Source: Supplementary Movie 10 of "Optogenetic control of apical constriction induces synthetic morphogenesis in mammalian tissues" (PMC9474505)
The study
The authors built OptoShroom3, a two-part, blue-light-controlled version of Shroom3, a regulator of apical constriction (active shrinking of a cell's apical surface). Blue light makes the two parts, GFP-NShroom3-iLID and SspB-mCherry-CShroom3, bind. They test it in epithelial cell sheets and organoids.

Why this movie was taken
It tests the tool on whole optic vesicles (about days 6-8 of culture) in organoids made from mouse embryonic stem cells stably expressing both parts. In these organoids the inner surface, facing the lumen, is apical. Three panels appear side by side, apparently separate samples, with transmitted light in grey and fluorescence overlaid in red. The title card names GFP-NShroom3-iLID, which marks the apical side in differentiated neuroepithelium; whether the red overlay is this signal or the mCherry part is unclear. White polygons mark the stimulated areas, and a label gives the 488 nm light state. Confocal imaging; clock in minutes, reading 85 min at the end. Scale bar 50 µm in the middle panel; the other bars have no readable value.

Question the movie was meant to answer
Does the shape or size of the vesicle, or of the lumen inside it, change with the state of the light, and if so when and where?

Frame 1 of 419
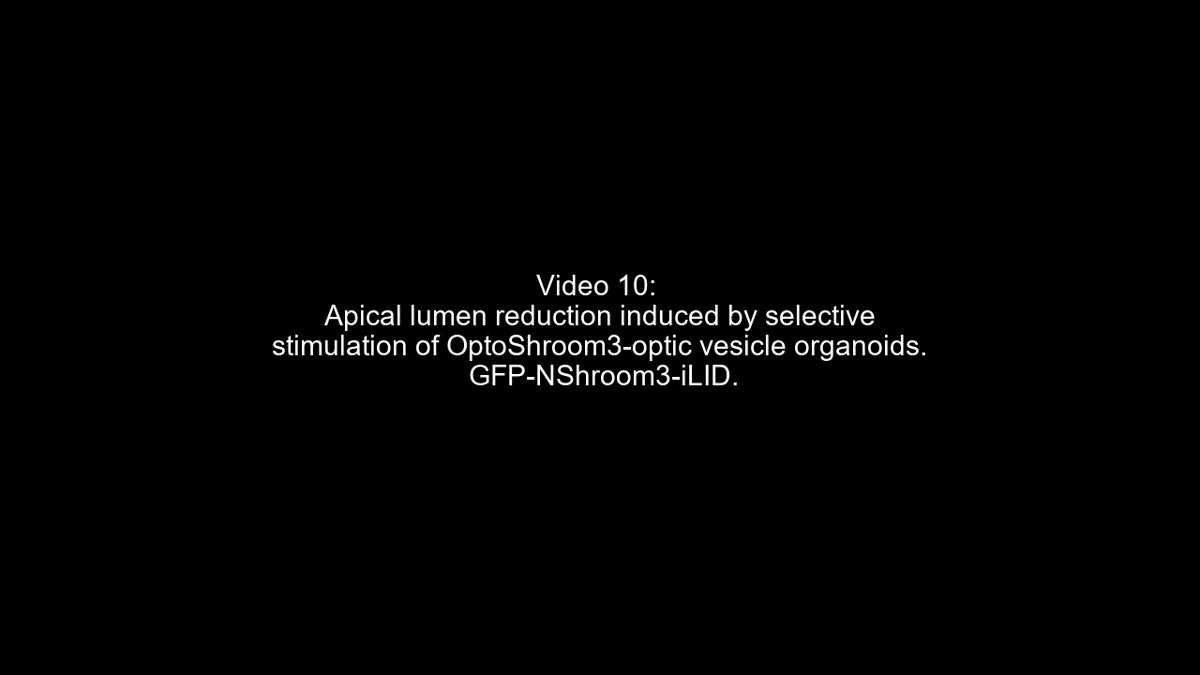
The system is the optic vesicle, a closed neuroepithelial sac that mouse embryonic stem cells build in organoid culture. Its elongated cells point their apical ends inward, so their joined apical surfaces form the wall of the lumen. In vertebrate epithelia generally, Shroom3 uses its N-terminal half to reach apical actin and junctions, and its C-terminal half to recruit Rho kinase, which activates myosin II; the actomyosin network then tightens and each apical surface shrinks. OptoShroom3 separates these two jobs. GFP-NShroom3-iLID should sit apically, and blue light should make iLID bind SspB, bringing the CShroom3 half, and with it Rho kinase, to that site. In the dark, iLID relaxes and the halves should part again.

The experiment asks whether apical tension switched on in chosen regions can reshape a whole vesicle. Constricting cells around a lumen should pull its wall inward, but lumen fluid resists compression, so shrinkage would probably require fluid to leave or shift out of the imaged plane, or the neighbouring wall to stretch.

Only the title card is showing, so no tissue state can be read yet. Its "apical lumen reduction" is the authors' conclusion, still to be checked against the lumen before, during and after light.

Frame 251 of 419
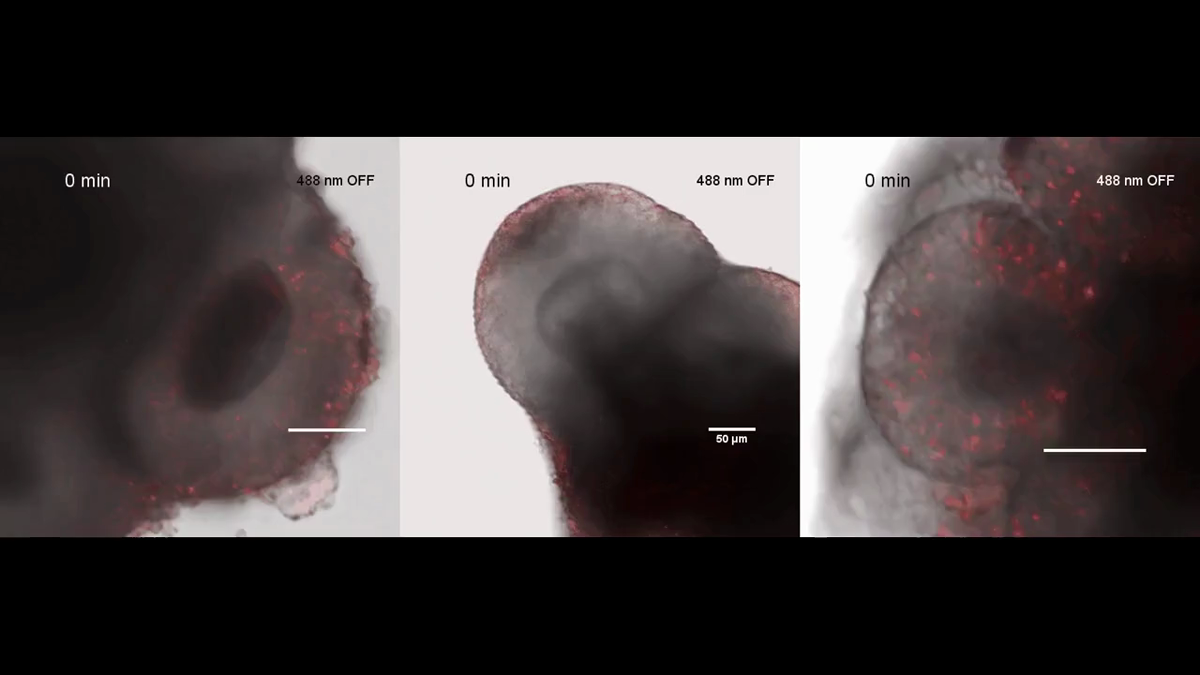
The three vesicles are at rest in the dark, so their lumens reflect ordinary tension and fluid pressure, before any added light-driven pull. Each bulges from a dense organoid body. A thick neuroepithelial wall encloses a sharply bounded oval lumen in the first vesicle, a partly obscured cavity in the second, and an indistinct dark centre, probably lumen, in the third. These outlines are the baseline; the third will be hardest to judge.

Fluorescence lies along the outer, basal margins and in puncta scattered through the walls, with no strong ring at the lumen. Exciting GFP normally needs blue light, which would also activate iLID, so a signal recorded with 488 nm off is more likely SspB-mCherry-CShroom3. Its weak apical enrichment would then fit an unbound half, though poor light penetration could hide deeper signal. The puncta may be mCherry in lysosomes or aggregates. Nothing here yet shows constriction.

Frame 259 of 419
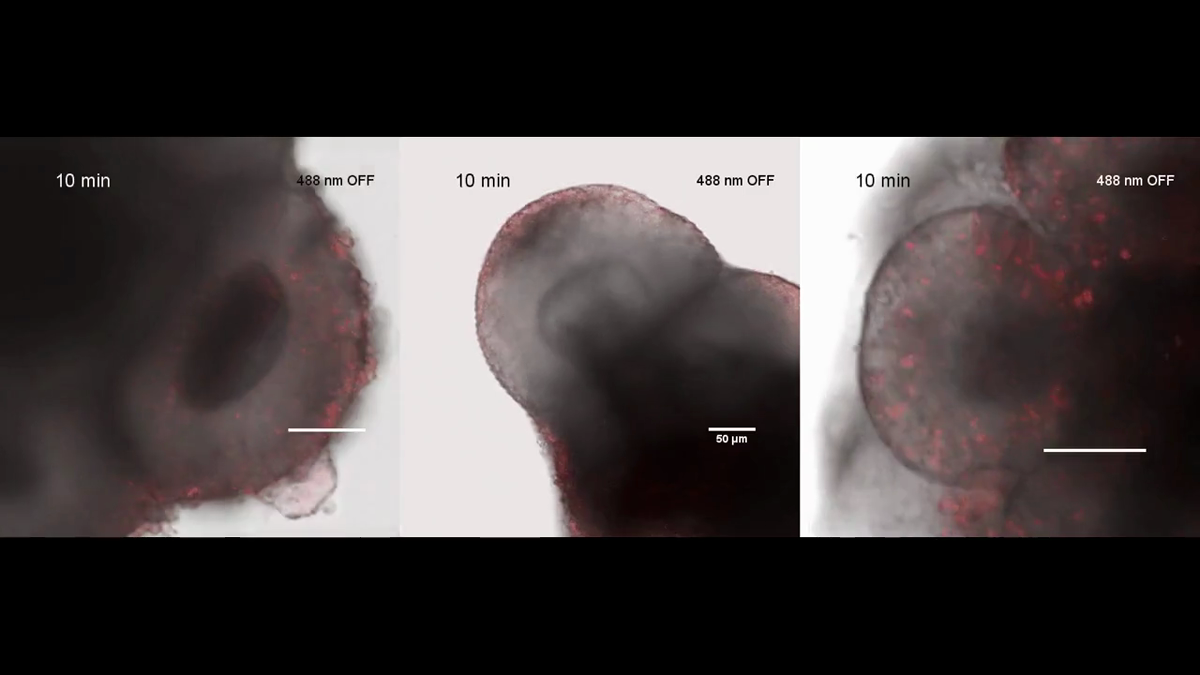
The three vesicles hold their shape through ten minutes of darkness, so wall tension and lumen pressure are close to balanced on this timescale. The first vesicle's oval lumen keeps nearly the same outline, with any difference too small to call constriction, and the outer contours of the other two barely move. This matters because iLID-driven recruitment typically takes seconds and actomyosin responses take minutes: a clear, quick lumen change after light comes on would stand out against this quiet baseline.

The tissue is still active inside. In the third vesicle many puncta change position and brightness between the five-minute time points while the wall stays put. This suits mobile lysosomes or aggregates carried within cells, though a slight focus shift would also swap puncta in and out of view. No signal gathers along the lumen, as expected if the two halves remain apart in the dark.

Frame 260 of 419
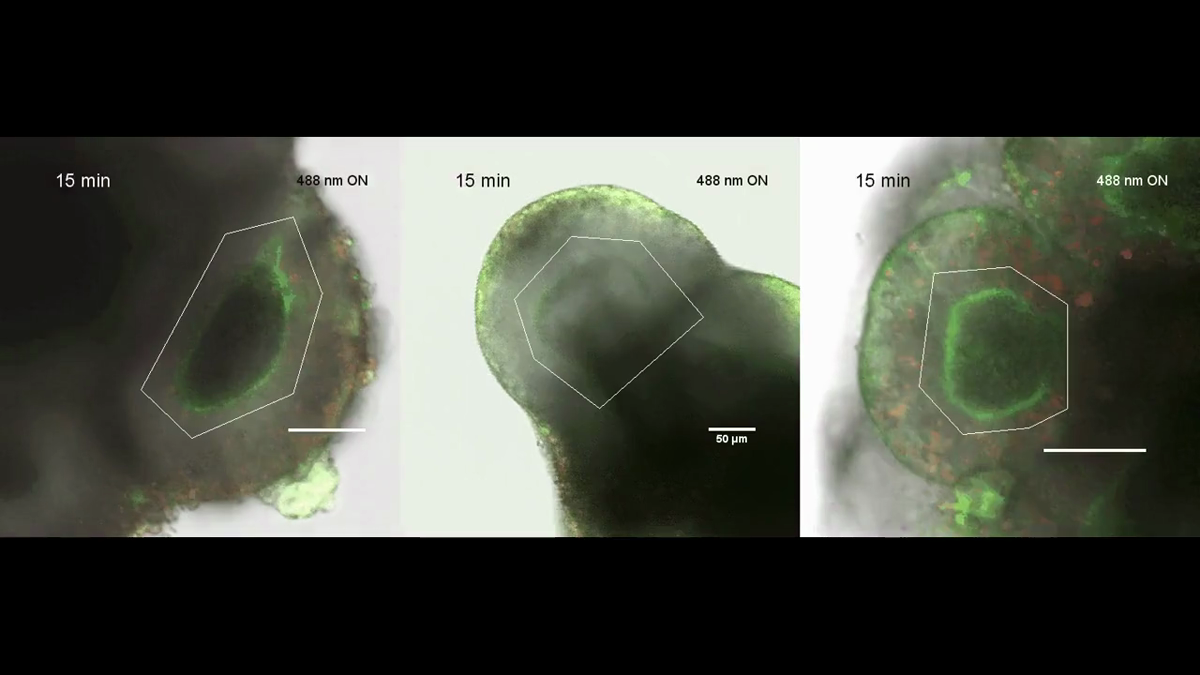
Blue light now reaches the tissue, and it reveals that the N-terminal half of the tool is already in place at the apical side. GFP-NShroom3-iLID lines the lumen in the first and third vesicles, confirming that the third vesicle's dark centre is lumen, and in the first it continues past the upper tip, where apical faces probably meet in a narrow cleft. In the middle vesicle a short, faint arc marks the cavity's free-side edge, so that edge is apical too. This lining need not be newly recruited: GFP was simply not excited in the dark, so the earlier lack of a ring described only the other signal, now more confidently SspB-mCherry-CShroom3.

GFP also shines in the outer walls beyond the polygons, so imaging light probably activates iLID there too, but the apical pool is where bound CShroom3 should raise tension. Its mCherry shows no clear gathering at the lumen yet. The first lumen keeps nearly its dark outline, so binding may have begun, but constriction is not yet visible.

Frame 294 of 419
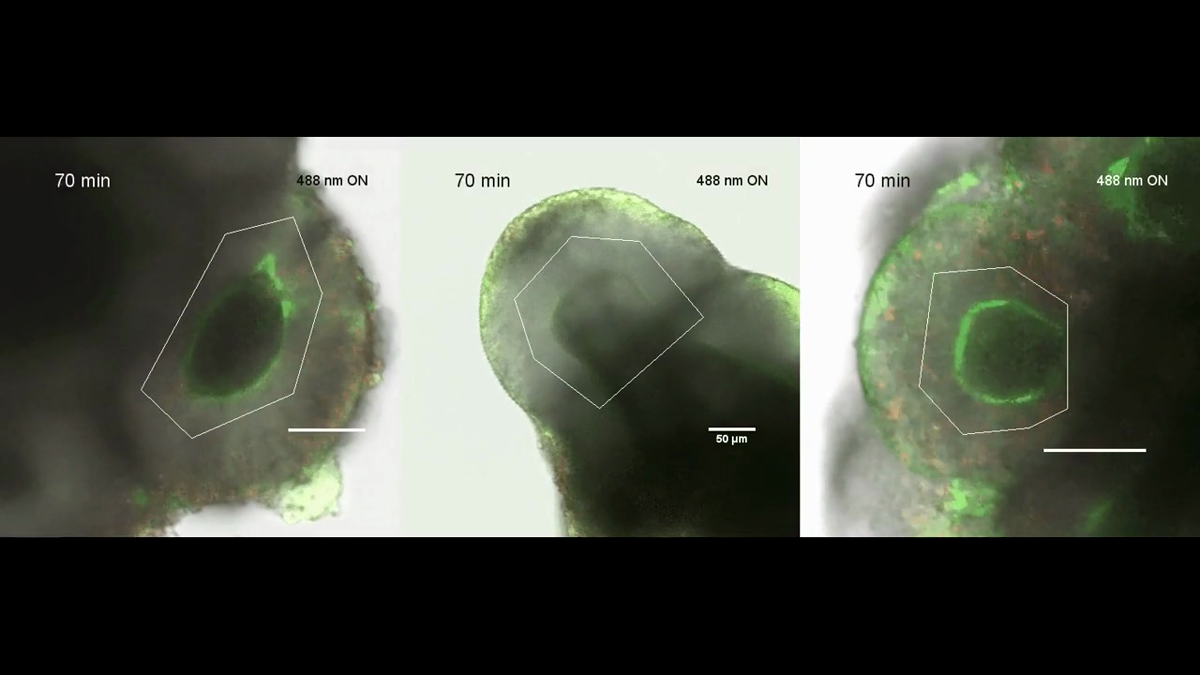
Apical constriction is probably now pulling the neuroepithelial walls inward: under sustained blue light, the lumen cross-sections shrink in the first and third vesicles. In the third, the apical lining retreats on every side that can be followed, losing roughly a fifth of its height. Much of this comes within the first ten minutes, then slows, as expected if actomyosin tension rises quickly and lumen pressure or tissue stiffness increasingly resists it. The first lumen shortens mainly along its long axis, becoming rounder. The middle cavity also appears to tighten, less certainly.

The outer contours change far less, so the wall thickens. Cells that narrow apically while keeping their volume should lengthen or bulge basally, which fits. Where the lumen fluid goes remains unseen; it may leak out or move out of plane.

The change far exceeds the dark-period drift, but focal drift is not excluded. SspB-mCherry-CShroom3 still shows no clear apical gathering, so recruitment is inferred. Relaxation in darkness would strengthen the case.

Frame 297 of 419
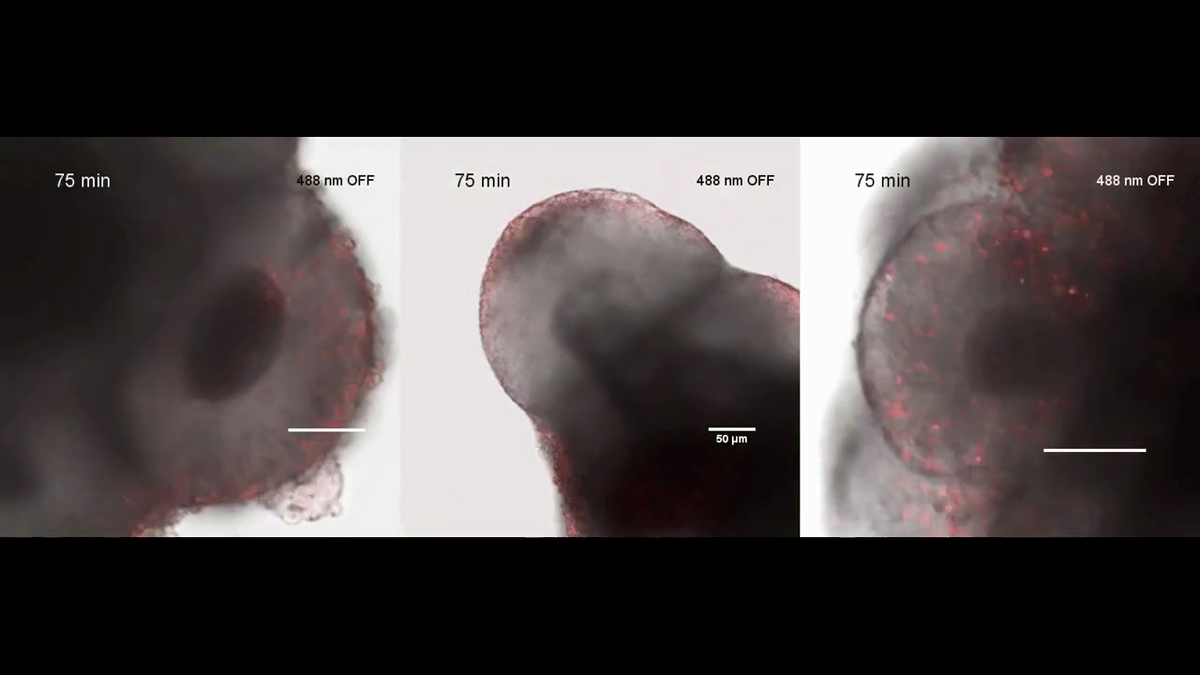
The vesicles have just returned to darkness, and their tissue has not visibly relaxed yet. The first lumen stays short and rounded, and the third lumen's dark edge lies about where the inner face of its apical lining was at the last lit time point. The outer contours also hold.

The tool itself may not have come fully apart. A faint band of SspB-mCherry-CShroom3 now lines the first lumen's upper tip, where GFP-NShroom3-iLID was brightest. That place was dimmer in the pre-light dark, when GFP was equally absent, so unmasking alone does not explain the band; a pool recruited during the light probably does. In a companion movie of the same organoids, where mCherry has its own panel, an apical band gathers under light and is still present at the 75 min time point. iLID lets go of SspB with a half-time of about 20 s in HeLa cells (PMC10393062), so this image may fall very soon after the last light.

The unchanged shape therefore cannot yet show that constriction outlasts the tool. GFP-NShroom3-iLID vanishes because it is no longer excited, not because it has left the apical side. Relaxation, if it comes, should follow as myosin activity decays and fluid returns.

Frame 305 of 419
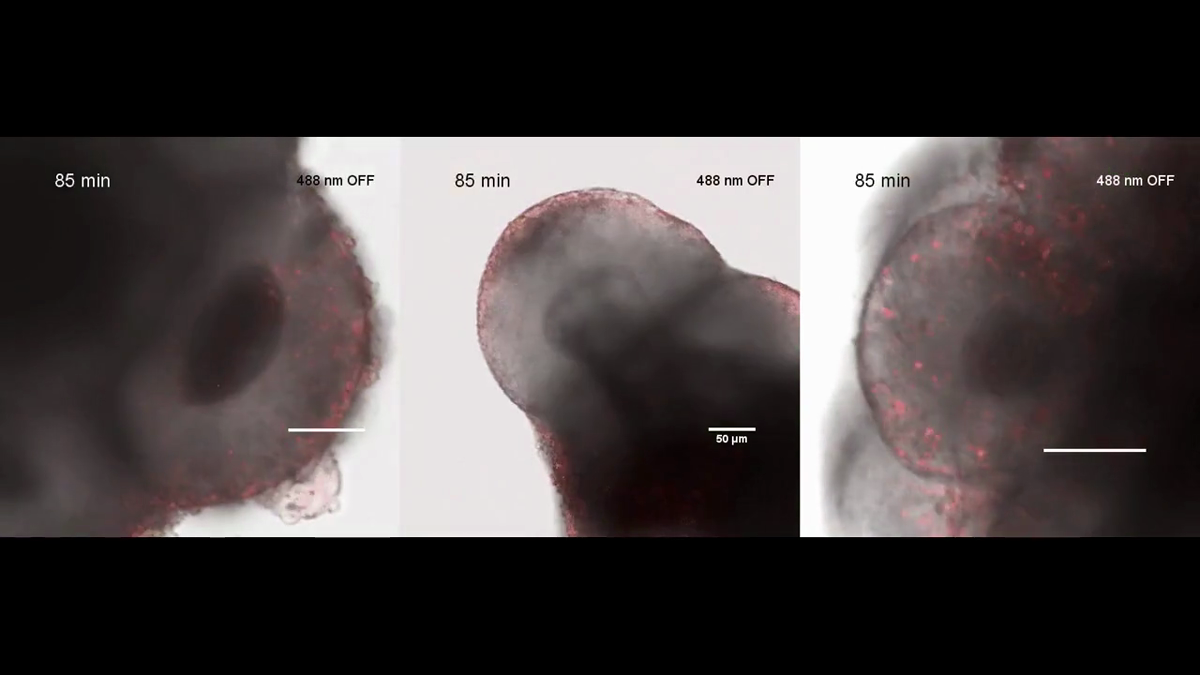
The neuroepithelium is probably starting to relax in the dark, changing the constricted lumen's shape more than its size. The first lumen lengthens by about 8% along the axis that shortened under light, most of it within five minutes. It also narrows by roughly 5%, so its cross-section in this plane does not grow. The middle cavity does widen: its free-side edge moves outward about three times as far as its basal contour. The third lumen's diffuse edge shows no reopening.

The outer contours move little, so the inner wall is again where shape changes, as expected if apical tension is falling. The faint SspB-mCherry-CShroom3 band beside the first lumen's tip drops back close to its pre-light level by 80 min, which fits CShroom3, and presumably Rho kinase, leaving the apical side as iLID reverts. Falling myosin activity would then let wall elasticity stretch the lumen lengthwise again. Regaining area would also need lumen fluid to return, which probably takes longer.

A reversal of length on removing light makes one-way focal drift a weaker explanation, though drift could contribute to the narrowing.

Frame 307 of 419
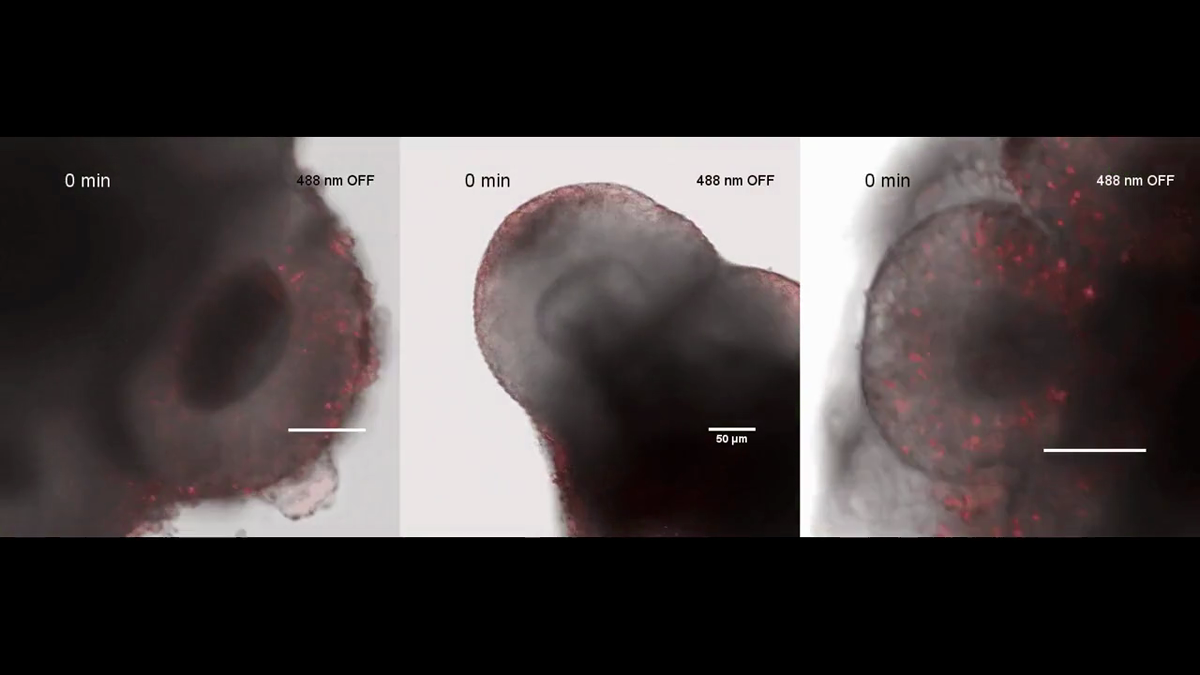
The clock has jumped from 85 min back to 0 min, so the same vesicles are shown again in their pre-light state; no tissue changed this way in real time. The jump does set the end of dark recovery directly against the starting point, and it suggests that the neuroepithelium relaxed only partly. The first lumen is about 5% longer and nearly 10% wider at 0 min than at 85 min, so most of its length had returned by the end but its cross-section was still roughly 15% smaller. The third lumen also looks broader at the start: on its free side the dark edge lies about 10% farther from the lumen centre, while the basal contour is nearly in the same place, so the wall is thinner. The middle cavity differs only slightly.

The halves of OptoShroom3 should have separated well before 85 min, so any remaining constriction probably lies downstream: actomyosin that disassembles slowly, lumen fluid not yet replaced, or cells settled into a taller shape. Residual focal drift could account for part of it. The different puncta of SspB-mCherry-CShroom3 reflect the time jump, not sudden redistribution.

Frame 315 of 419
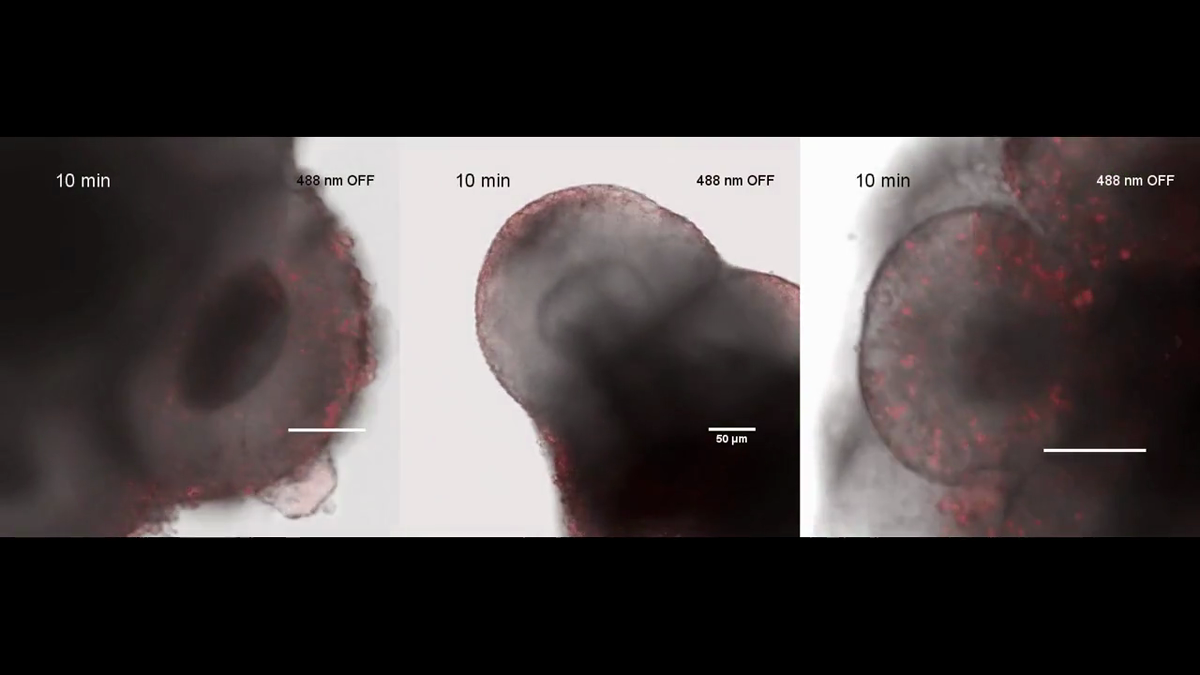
The neuroepithelium again holds a near-steady balance of wall tension and lumen pressure. This is the same ten-minute dark baseline replayed, so it confirms the earlier reading but does not add an independent test. The first vesicle's lumen keeps its length and oval shape, and the middle cavity and its free wall stay put. The third lumen's edge remains too diffuse to exclude a small change.

SspB-mCherry-CShroom3 still does not gather at any lumen. Its puncta rearrange within the third wall, and a small group near the first vesicle's basal margin becomes more compact and prominent over the first five minutes. This is probably vesicle or aggregate traffic, or slight focus change, with no accompanying pull on the tissue.

The first lumen's length varies here by no more than about 2%, so the roughly 12% shortening under light stands well clear of short-term fluctuation. Its remaining shortfall of about 5% at 85 min does so only modestly, and slow drift over the whole recording could contribute to it.

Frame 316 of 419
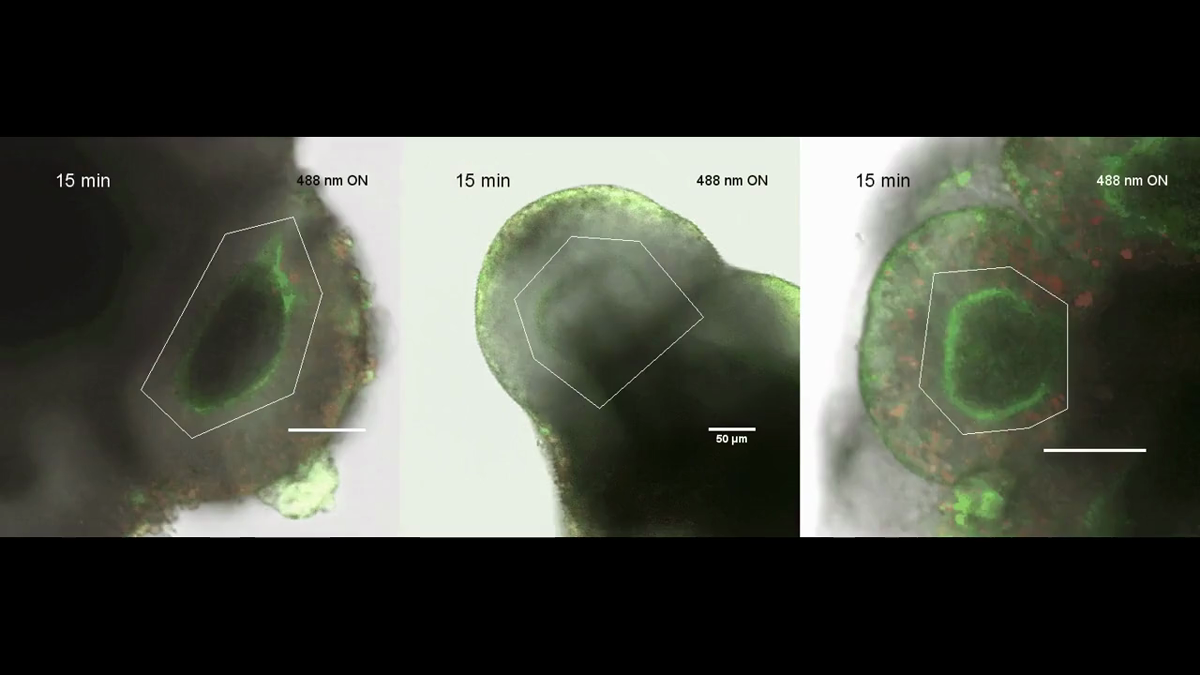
The vesicles are back at the replayed first lit time point, where OptoShroom3 can start coupling, and no constriction is visible yet. The first lumen keeps its dark length and oval shape, and the outer contours hold. This is the same event as before, not a second response.

In the third vesicle, GFP-NShroom3-iLID forms a smooth, almost continuous band around the lumen, fading toward the dense organoid body, where light probably penetrates poorly. If neighbouring cells' apical actomyosin is joined through junctions, as in other neuroepithelia, tension along this band would act like a tightening hoop. The band's lumen edge was too diffuse in the dark to compare, so any shrinkage in the first minutes of light would be missed, and the later loss of about a fifth may be an underestimate.

GFP-NShroom3-iLID also lies along the basal margin, but the polygon encloses mainly the apical side, so stimulation should favour apical over basal tension. SspB-mCherry-CShroom3 remains in puncta, without clear apical recruitment.

